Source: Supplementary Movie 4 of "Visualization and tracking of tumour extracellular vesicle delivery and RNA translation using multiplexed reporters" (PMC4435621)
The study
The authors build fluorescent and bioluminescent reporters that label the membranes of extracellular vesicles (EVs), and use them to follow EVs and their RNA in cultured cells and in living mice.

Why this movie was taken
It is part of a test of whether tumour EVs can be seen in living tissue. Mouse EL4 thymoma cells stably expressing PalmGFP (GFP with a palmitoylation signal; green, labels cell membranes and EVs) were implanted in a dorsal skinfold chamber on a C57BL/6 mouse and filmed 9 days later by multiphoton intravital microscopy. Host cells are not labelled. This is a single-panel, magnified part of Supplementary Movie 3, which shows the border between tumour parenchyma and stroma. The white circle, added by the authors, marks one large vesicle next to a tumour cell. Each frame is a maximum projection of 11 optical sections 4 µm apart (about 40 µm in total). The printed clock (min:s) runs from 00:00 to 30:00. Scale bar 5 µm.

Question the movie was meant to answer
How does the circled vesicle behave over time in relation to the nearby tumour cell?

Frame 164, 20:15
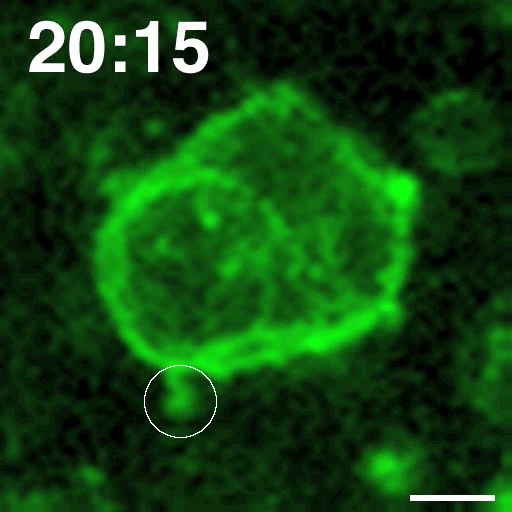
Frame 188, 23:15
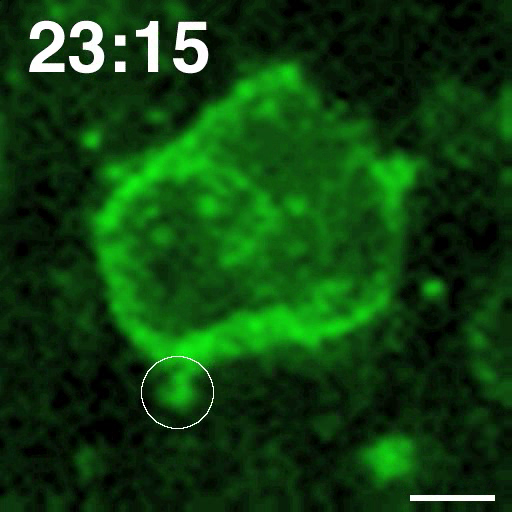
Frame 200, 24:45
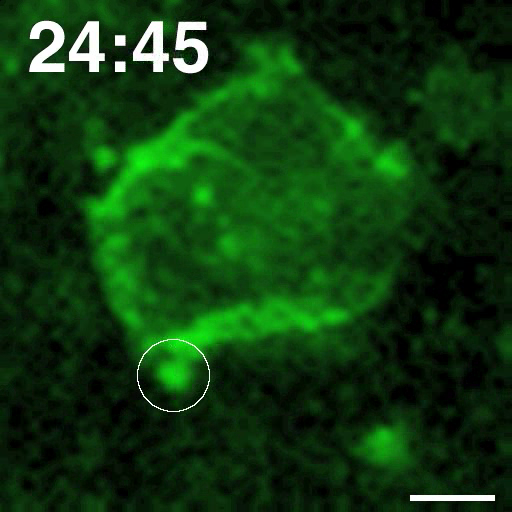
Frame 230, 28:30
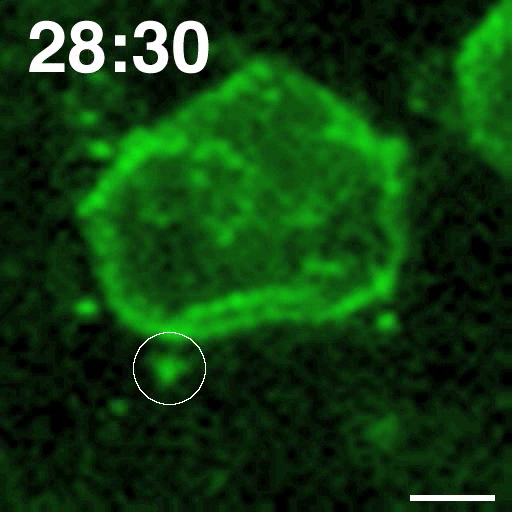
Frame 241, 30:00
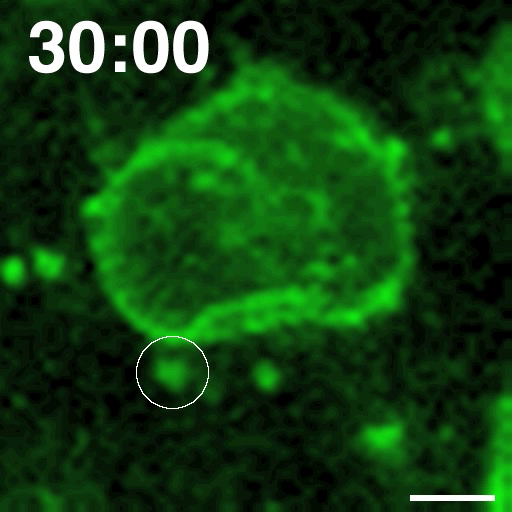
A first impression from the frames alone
Possible release of a labelled body through a transient rim disruption, which the notes do not mention. Seen: the rim is smooth at 27:15. At 28:15 the corner carries a chain of bright knobs and the basal rim beside it is faint or interrupted. At 28:30 the rim is continuous again and one compact round body, about 1 µm wide, lies just outside it. At 29:00 a bright body with a small companion lies several micrometres farther out. Inference: this is the best candidate in the movie for a body leaving this cell and being carried off, much faster than anything the circled vesicle does. Free bodies pass often at this time, so one could have brushed the corner by chance, and the 29:00 body need not be the same one.

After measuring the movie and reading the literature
Vesicles near a tumour cell's corner, release unproven
Bright dots beside the corner of one tumour cell near the end of the movie look like a piece being released, but filling in the skipped images shows dots on several sides of the cell, which fits vesicles being carried past it better, although release cannot be ruled out.

Does this tumour cell shed a labelled body from its lower right corner in the last two minutes? The tests that would settle it, depth and continuous tracking, cannot be run: each image flattens 11 planes, images are 15 s apart, and host cells are unlabelled. One chance test came out partly against my favoured reading. The bodies are real; release is not supported, and not excluded.

The movie holds 121 images, each shown for about two frames, with picture and clock changing on different frames. The three stills the first reader compared are 28:15, 28:45 and 29:15, with images skipped between; Fig. 5c prints 29:15 on its panel with the same body.

With the gaps filled, knobs sit at the corner at 28:15; at 28:30 a knob is on the rim and a separate body lies under the base; at 28:45 one body is 0.9 um out; at 29:00 a pair stands off the right flank; at 29:15 a body with companion is 5.8 um out at lower right; at 29:30 knobs are back. Joined as one track, direction changes, steps reach 9.3 um in 15 s, and brightness rises from 138 to 206 after the supposed release.

The rim beside the knob is dim at 28:15. In absolute terms only 6 of 121 images are lower; relative to its own image 41 are. Dimming began before any knob. That is a faint rim, not a shown opening.

Transient bright bodies number 20 in images 110-120, against 4-13 in other windows of that length; 14 of the 20 are not near the rim, and the first is 7.1 um away at far left. In Movie 5 one circled cluster moves 0.6-10.5 um per 15 s. Puncta are nearly absent with soluble GFP. All this fits bodies in transit.

Against it, 4 of the 6 near-rim transients are at this corner, expected by chance in 1.8% of runs. So independent random passing is a poor account; a carrier lingering at the corner, or a source there, is needed. A search for a dim carrier was inconclusive.

The paper already describes larger vesicles moving singly or in fast clusters, probably with motile cells. PMC4448148 reports release of such vesicles in living mice. This is one event at one cell: transit about 70%, shedding about 20%. Fast single-plane imaging with a host-cell label would decide.

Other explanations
A. Shedding from this cell at the corner. For: knobs touch the rim at 28:15 and 28:30; a free body 0.9 um out at 28:45; 4 of 6 near-rim transients sit at this one corner (p = 0.018); absolute rim intensity at 28:15 is low (6 of 121 lower); the paper reports bud-like structures in cultured PalmGFP cells. Against: no neck resolved; relative rim intensity ordinary (41 of 121 lower); brightness rises 138 to 206 after the supposed release; equal bodies occur far from this corner. Repeated knobs at 29:30 fit a lingering carrier or repeated shedding equally. About 20%.
B. Overlap in projection, no contact. For: 11 planes 4 um apart are flattened. Nothing excludes it; counted within the favoured reading.
C. One moving body caught in several planes of a stack, giving a 'chain' or 'companion'. For: bodies move 5-9 um per 15 s stack. Against: pairs and triplets are seen in Movie 5. Untestable here; could shape single images under any reading.
D. Host cell biting off membrane. For: would give knobs and fast removal. Against: no host label, no stalk. About 7%.
E. Frame or compression artefact. Against: repeated frames understood and the 29:15 body is in Fig. 5c. About 3%.

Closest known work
PMC4435621 (source; passages and Fig. 5 opened): same movie; ~1 um EVs moving singly or in fast clusters, put down to motile host cells. Left over here: only that such bodies gather at one corner of one cell.
PMC4448148 (Zomer et al. 2015; passages opened; its movies not seen): nearest for the release reading. Reports intravital movies of MDA-MB-231 tumour cells releasing EVs of 2.5 um and smaller, as projections of 5 planes. Differs in tumour, label and site. A true release here would be a new case of a known kind.
PMC7614509 (not opened): macrophages chase and capture migrating dead-cell fragments in germinal centres; different tissue.
PMC3918691 (not opened): S49 lymphoma cells release microparticles after ionomycin in vitro.

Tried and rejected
Rim opening: unwrapped lower right rim in 121 images; the result depends on scaling (6 of 121 lower in absolute terms, 41 of 121 in relative terms). Single outward track: direction and brightness do not fit. Random placement of transients: speaks against independent passers; it ignores neighbouring cells and the choice of time window. Search for a dim carrier: inconclusive. Density by distance: 2.28 per 100 um2 at 0.6-1.5 um late against 1.19 mid-movie, in the direction of more bodies near the rim, but it includes the tethered vesicle. Movie 3: automatic match poor and hand-chosen crops did not show a matching cell. First spot detection returned nothing, replaced by a check. Movie 5 circle steps before frame 118 discarded because field-edge pixels corrupt frames 114 and 116.

